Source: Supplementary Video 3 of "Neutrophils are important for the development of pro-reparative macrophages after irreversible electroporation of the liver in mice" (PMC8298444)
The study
The authors apply irreversible electroporation (IRE: short, strong, non-thermal electric pulses that permanently permeabilise cell membranes; 1500 V/cm, 8 pulses of 100 μs) to the left liver lobe of living, anaesthetised mice, and follow tissue injury and innate immune cells by intravital imaging and flow cytometry.

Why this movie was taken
It is one of a series filmed at baseline and at set times after IRE; by file order this one is 1 hour after. LysM-eGFP mice: neutrophils are green. Red is intravenous anti-PECAM-1-PE, labelling vessel endothelium. Mice also received SYTOX Blue, a dead-cell stain; this movie's legend does not define blue, so blue is probably SYTOX but not certain. Thin rainbow lines appear to be cell tracks, coloured by time (blue early, red late; colour bar at lower right). Single panel, 25x objective, confocal microscope with 920 nm laser. Printed clock runs from 0 to about 14 min 44 s. Scale bar 50 µm.

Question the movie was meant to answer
How do neutrophils move in the treated liver at this time, and what is the state of the microvasculature around them?

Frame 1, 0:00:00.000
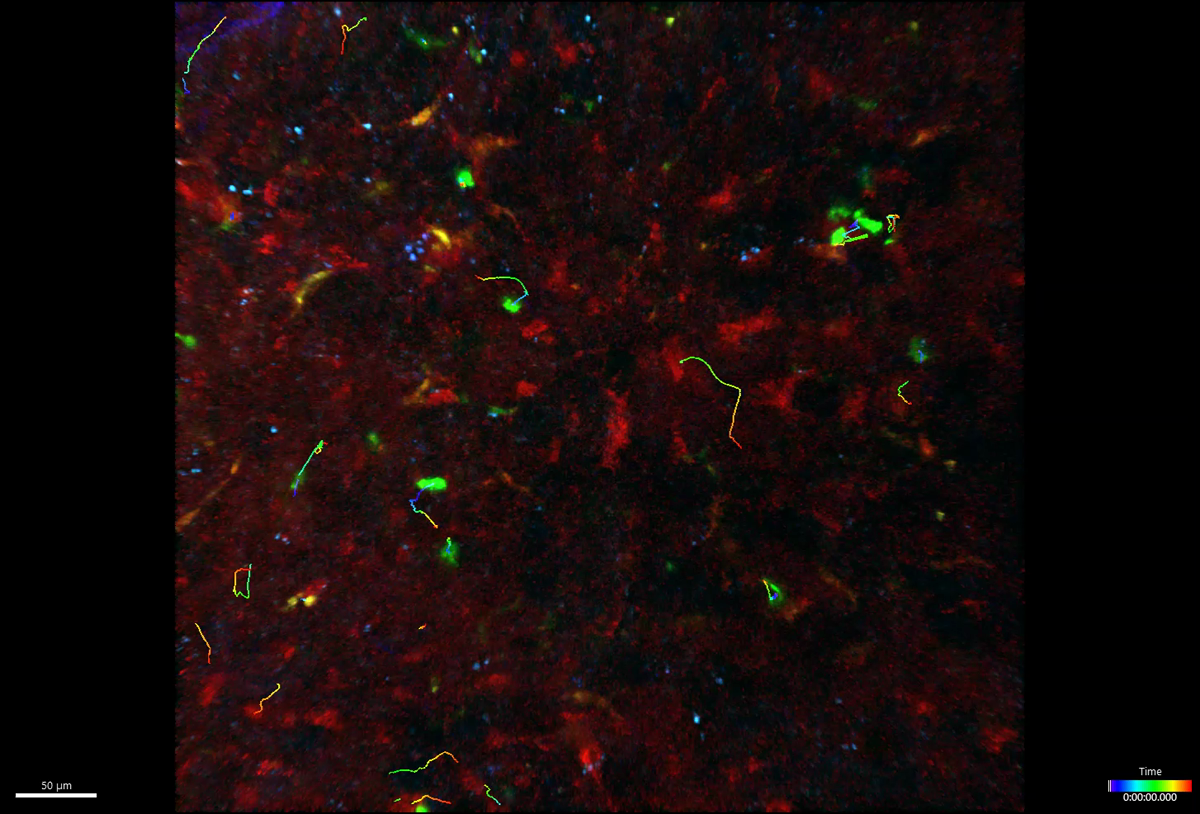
In a healthy liver, blood flows slowly through sinusoids, narrow channels lined by thin, fenestrated endothelium between plates of hepatocytes, and a few neutrophils patrol inside them. IRE permanently permeabilises cell membranes while largely sparing the matrix. In other liver injuries, dying cells release signals such as ATP and formyl peptides, and neutrophils are drawn in (PMC9323912). The movie tests how neutrophils crawl in this tissue, and what state its vessels are in.

An hour after the pulses, PECAM-1 antibody marks scattered patches over a diffuse haze instead of a continuous sinusoidal mesh. The untreated baseline movie of this series is also patchy, with patches of similar size that cover more of the tissue at its start. Patchiness alone therefore does not show that the sinusoids are broken; uneven antibody labelling is enough to explain it. Small puncta could be SYTOX-stained, but most are smaller than hepatocyte nuclei and also show in the eGFP channel, so they may be debris, small nuclei or autofluorescent granules.

Only a dozen or so clear LysM-eGFP neutrophils are present, mostly single and rounded or slightly elongated, with one small group. Elongated cells with both LysM-eGFP and PECAM-1-channel signal may be Kupffer cells or autofluorescent. The tracks, already drawn for the whole movie, are mostly tens of micrometres long and often bent, predicting slow crawling; several start late, where no neutrophil is visible yet.

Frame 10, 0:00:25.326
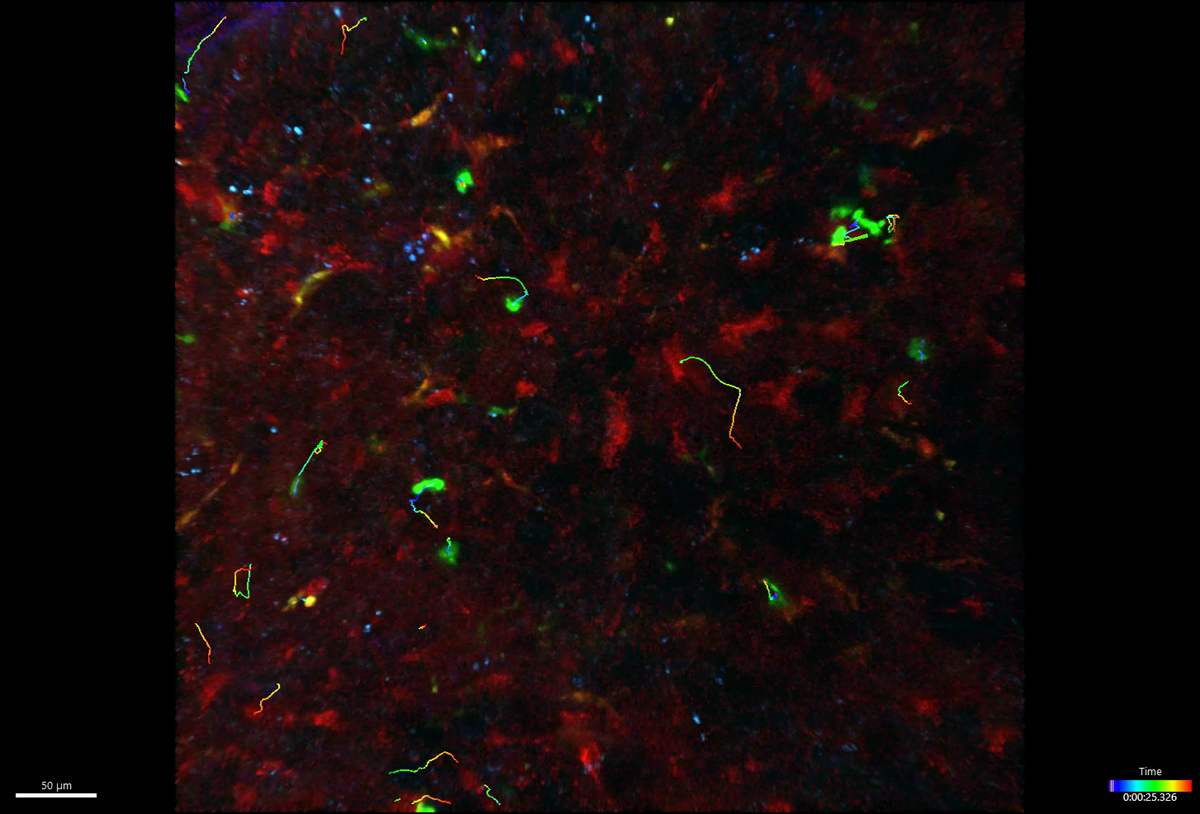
The neutrophils are alive and remodelling their shape, but over these 25 seconds they hardly travel. The elongated LysM-eGFP cell left of centre bends into a crescent, one end dipping toward the start of its track, while its body shifts only about 2 µm. The cell above it draws in its irregular outline and stays put. One cell in the small group reaches slightly toward its neighbours on the far side. This fits actin-driven crawling, in which a neutrophil extends and reorients its front before the body follows; cells carried by blood would leave the field within seconds.

One neutrophil appears at the upper-left tissue edge, at the early end of a track, so it has probably crawled in from outside the field or from another depth.

The PECAM-1 patches and probable SYTOX puncta stay in place. That gives no sign of new endothelial damage or cell death, though fixed labels cannot show whether blood is flowing.

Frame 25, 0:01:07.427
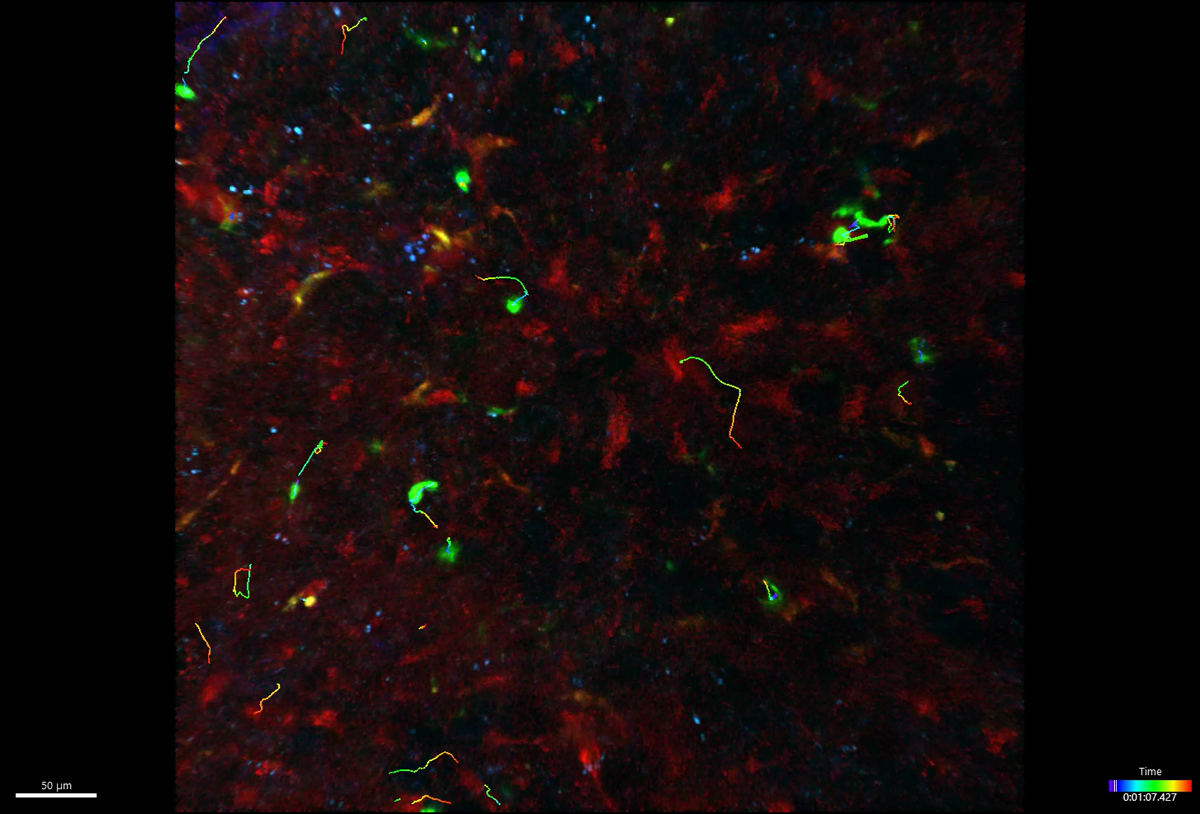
The crescent-shaped neutrophil left of centre now carries out the turn it had begun. Over 42 seconds its bulk shifts into the end that dipped toward its track, leaving a thinner, curved rear, and its centre advances roughly 6 µm, or about 8 µm/min. That order, front first and body after, fits amoeboid crawling: actin probably pushes the new front while myosin contraction draws in the rear. The bend may follow a curved sinusoid, but PECAM-1 outlines no channel here to confirm it.

Most other neutrophils stay nearly in place. The irregular cell above it and one member of the small group become more compact, so shape change need not mean travel. The upper-left arrival now lies more fully in the field, supporting entry by crawling. A dim neutrophil farther left sharpens at its track's start, probably by moving into focus rather than making more eGFP, which would take longer.

PECAM-1 patches and the probable SYTOX puncta hold their positions, so the tissue itself shows no visible further breakdown.

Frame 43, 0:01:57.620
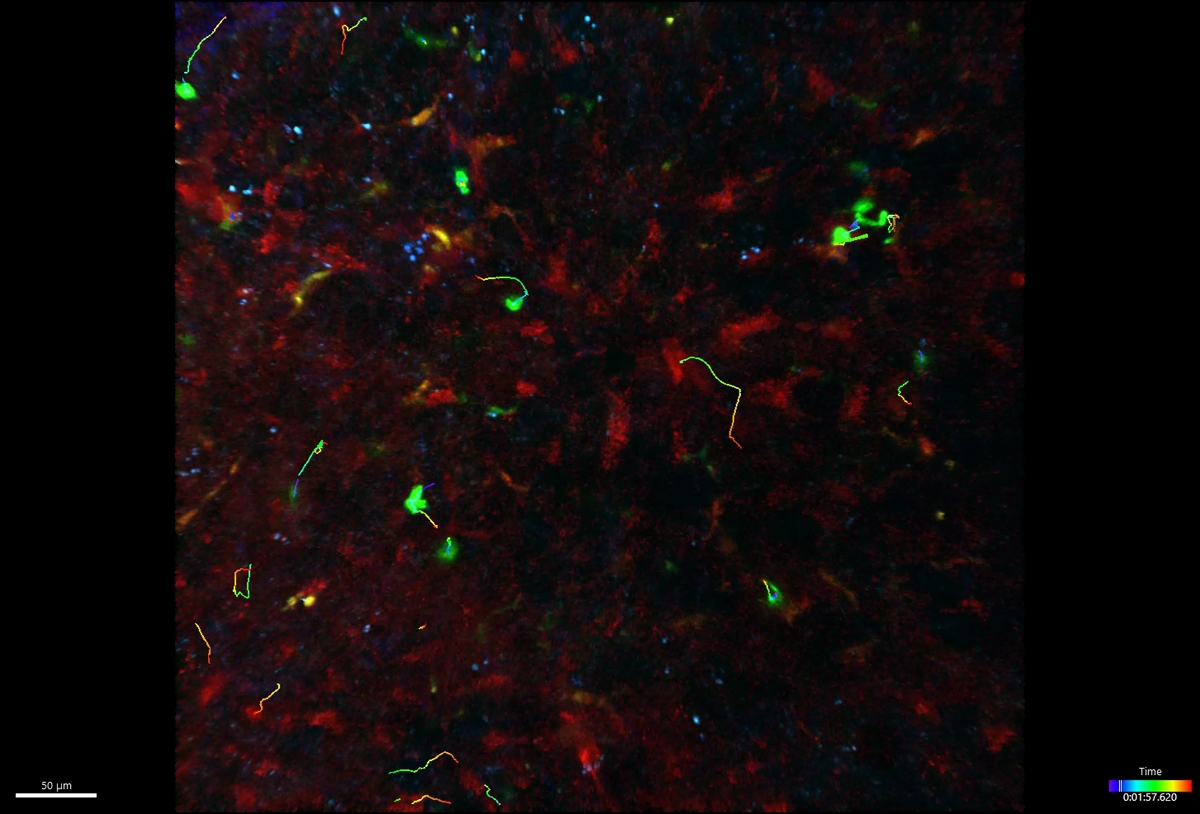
The crescent-shaped neutrophil left of centre completes its step by pulling in its tail. The curved rear arm shortens steadily over about 40 seconds, baring the earliest stretch of its track, and the cell gathers into a compact body. Its centre moves only about 5 µm in 50 seconds, so most of this phase is rear retraction, probably driven by myosin contraction and release of rear adhesions. By the end the cell bears several short lobes, perhaps because it is testing competing fronts before committing to a direction.

Within the small group, one member draws its spread outline into a rounder body but stays beside its neighbours. Contact or a local attractant could hold them there; neither is visible.

The neutrophil farther left keeps its place, then dims within the last few seconds. Its track continues, so it has more likely slipped out of focus than died and leaked eGFP.

PECAM-1 patches and the probable SYTOX puncta are unchanged, so these cells are moving through tissue with no visible new damage.

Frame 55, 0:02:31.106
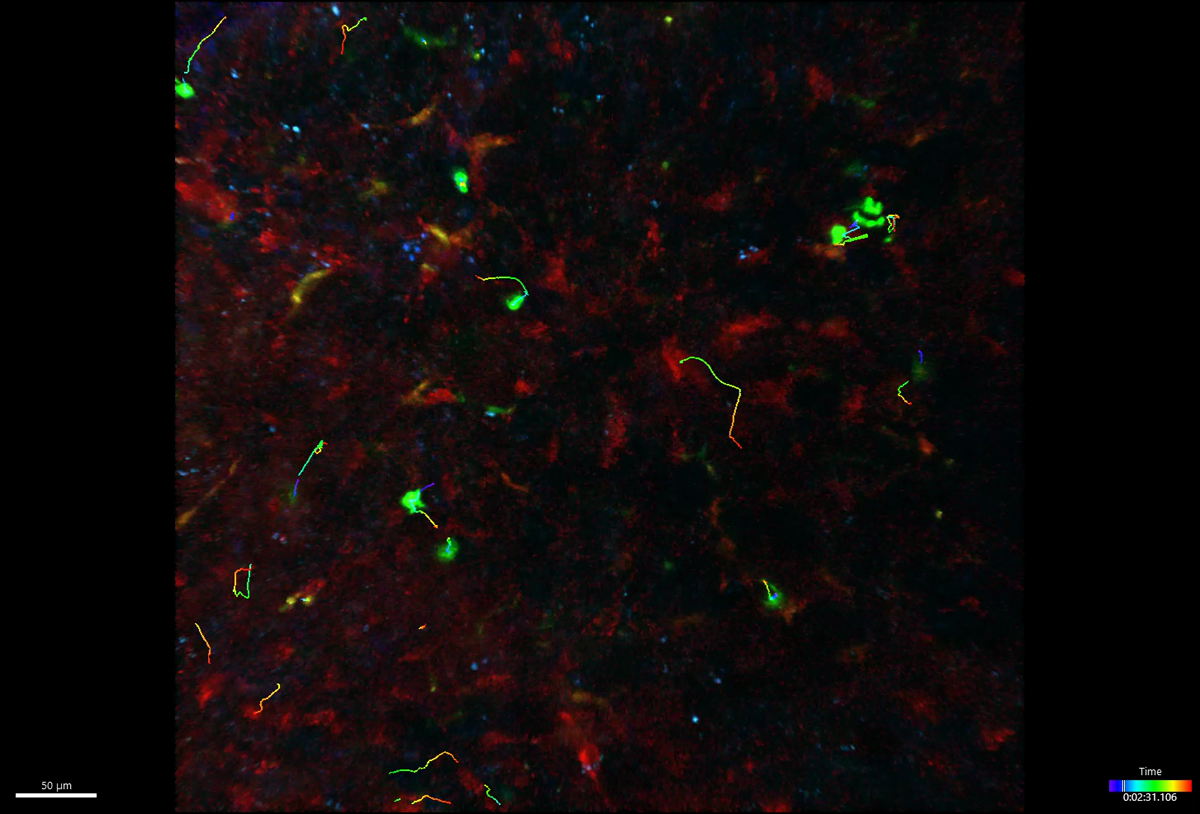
Most neutrophils are pausing rather than migrating. The lobed neutrophil left of centre draws in its longer protrusions and becomes a compact, knobbly body, moving only about 2 µm in 33 seconds. None of its competing fronts has won; without a lasting, polarised actin front, retraction probably just rounds the cell up.

The dim neutrophil below the small group does travel. It slides about 8 µm away from the group and bares the start of its track, at roughly 14 µm/min, so neighbouring cells differ in motility within the same tissue. Within the group, the far member becomes sharper and more lobed against its neighbours, which could be reshaping or a rise into focus.

By the end, several stationary cells with LysM-eGFP and PECAM-1-channel signal and some probable SYTOX puncta fade together. Such a simultaneous loss fits a small shift in imaging depth better than cells losing their labels, so it does not indicate recovery or new vascular damage.

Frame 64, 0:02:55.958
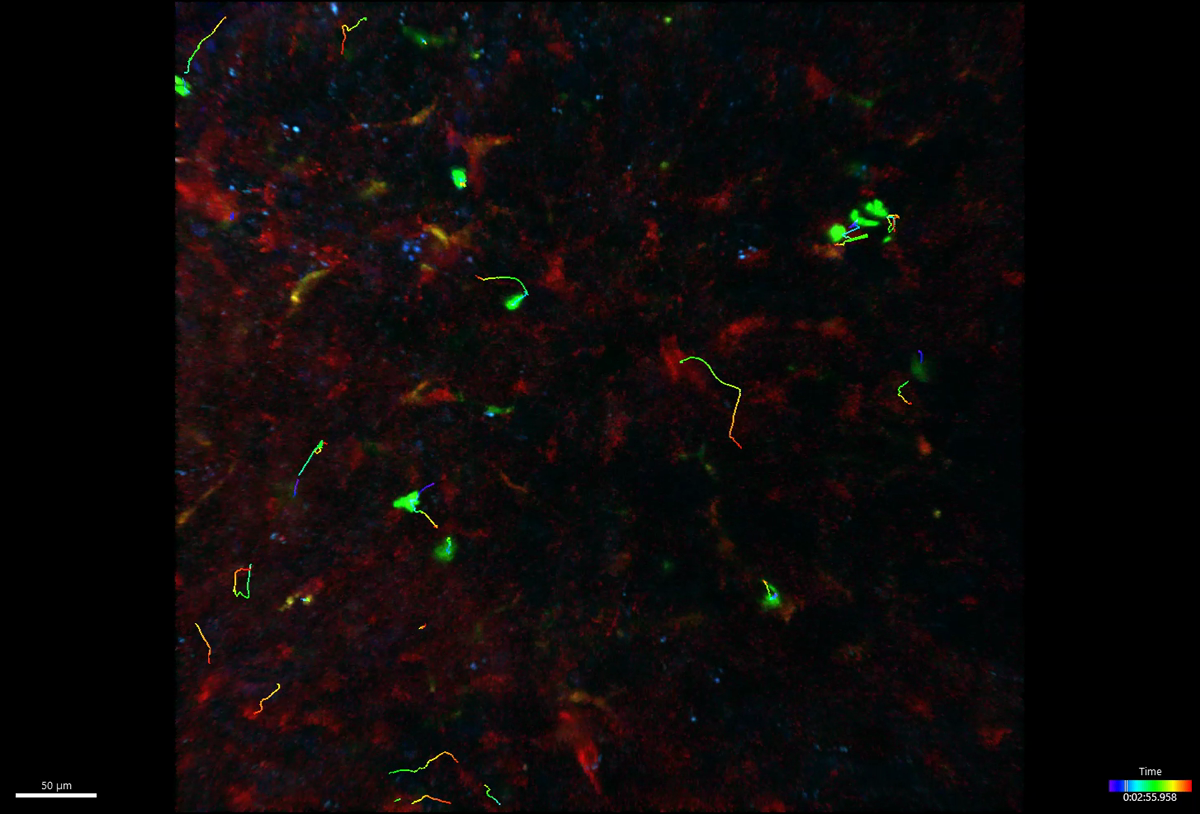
The neutrophil left of centre ends its pause by polarising. One of its short lobes becomes a single pointed front, lengthening over successive scans by about 4-5 µm in 25 seconds, while the body follows by only about 2 µm. A local patch of actin growth has probably outcompeted the other fronts for now. The front points away from the later part of the cell's track, so this is likely another exploratory bout rather than steady pursuit of one attractant source.

The upper-left neutrophil slips back toward the field edge, so its entry was not sustained. The dim cell below the small group, which had been moving, now halts. Within the group, the far members broaden and change outline but stay together. These cells switch between probing and pausing, with little net travel.

A few PECAM-1 patches sharpen while some probable SYTOX puncta fade, most simply a small depth shift; the vessel pattern otherwise holds.

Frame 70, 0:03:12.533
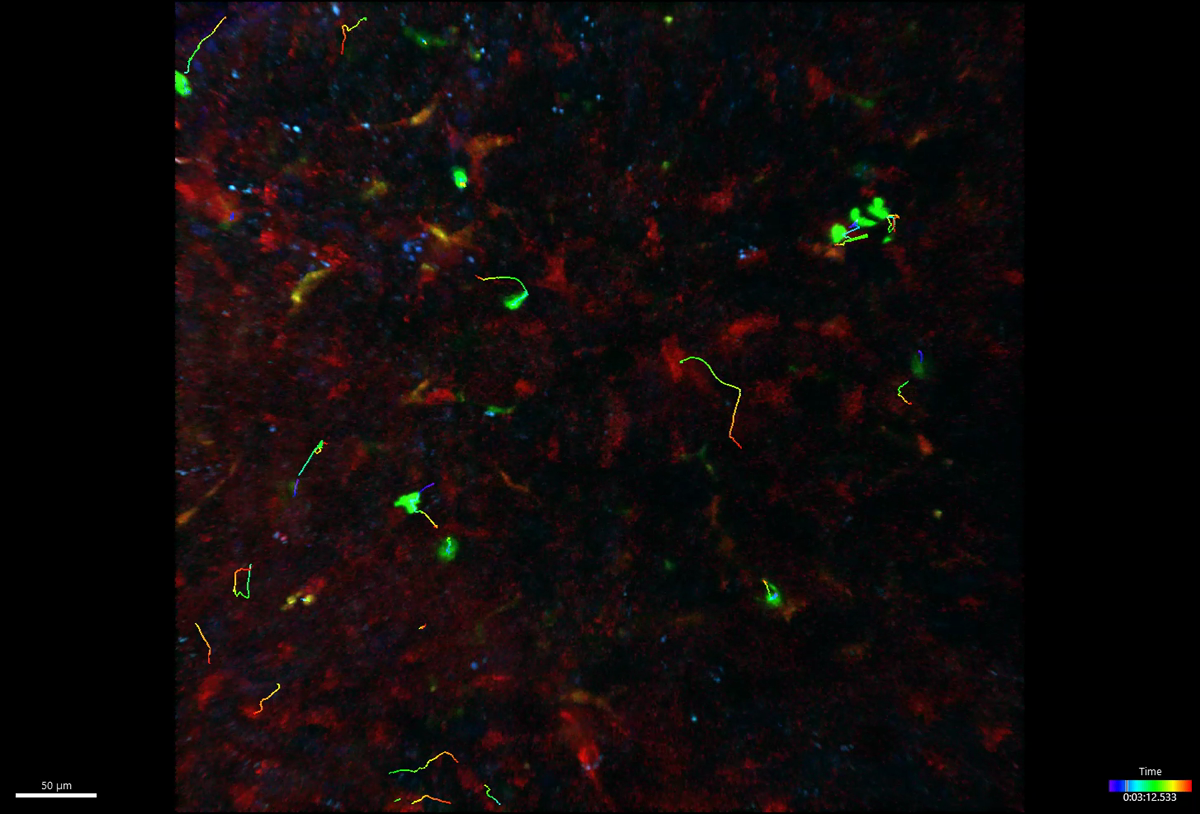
The neutrophils stay in a probing, mostly stationary state, with no cell making a clear net advance over these 17 seconds. The cell left of centre does not follow its pointed front. That end becomes blunter and the outline more knobbly, while the body stays within about 1-2 µm. This supports the earlier reading of an exploratory bout: the actin-rich front has probably stalled before adhesion and rear contraction could turn it into a step.

Within the small group, the far members change from a flattened mass into more distinct, rounded lobes but remain beside their neighbours. They are probably reshaping in place, though a slight focus change could also separate their outlines. The dim cell below them is still nearly halted, and the upper-left cell holds at the field edge.

Some PECAM-1 patches and probable SYTOX puncta look sharper together, which fits a small depth shift. Their arrangement is unchanged, so there is no sign of vessel repair or of further damage.

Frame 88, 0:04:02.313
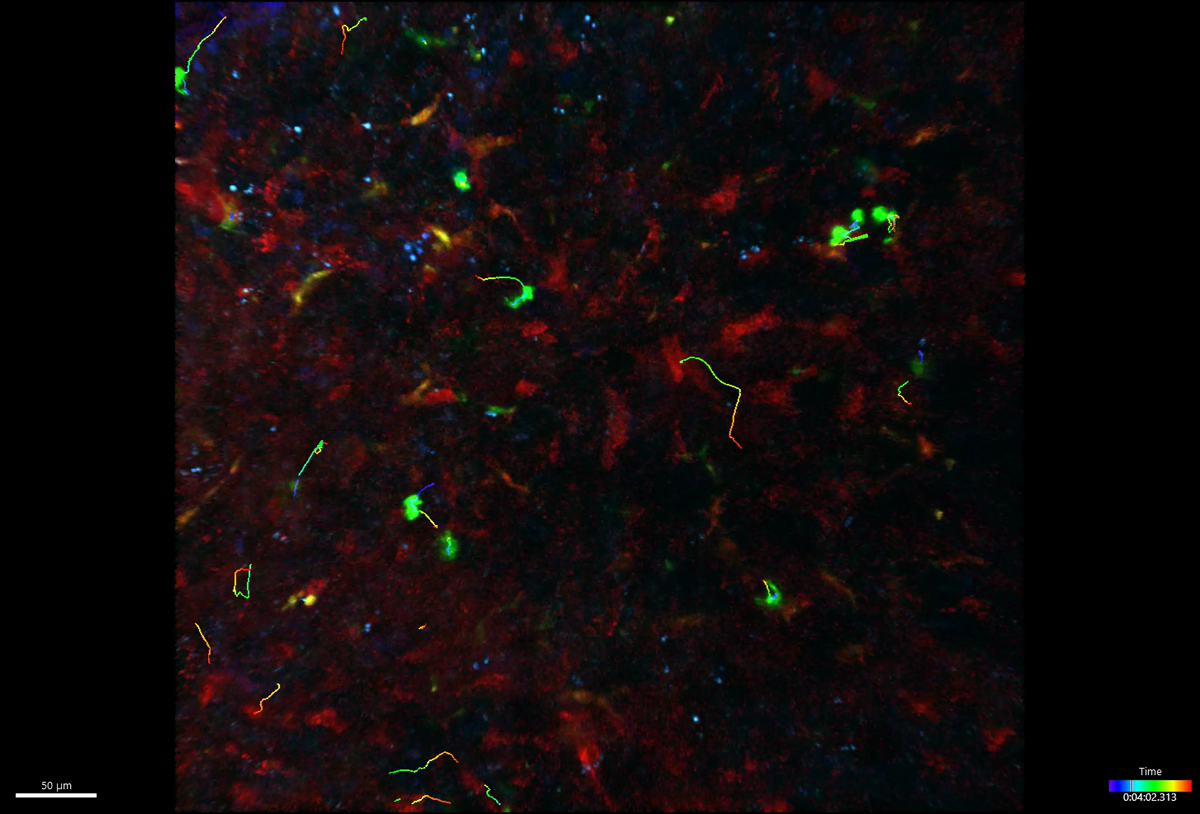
The neutrophils are still reshaping more than travelling, but two now shift their mass. The knobbly cell left of centre abandons its pointed front: the tip is drawn in over the first half of the interval, and the cell settles into a compact, two-lobed body about 4 µm toward the later part of its track. This confirms that the front was exploratory. Actin support there probably collapsed, letting contraction pull the cell back.

The irregular neutrophil above it does the opposite. It extends its upper end, becomes curved and moves its bulk into that end, shifting roughly 4 µm in 50 seconds toward the bend of its own track. It may be starting a step, with the thinner arm as its rear.

In the small group, the far members round up into separate bodies but stay together, so they probably lose protrusions without dispersing.

Fine PECAM-1 strands and the bright puncta sharpen together, most simply from a depth shift. Faint, rounded, nucleus-sized bodies in the probable SYTOX channel also become easier to see. Refocusing explains at least part of this, so it does not yet show new dye uptake.

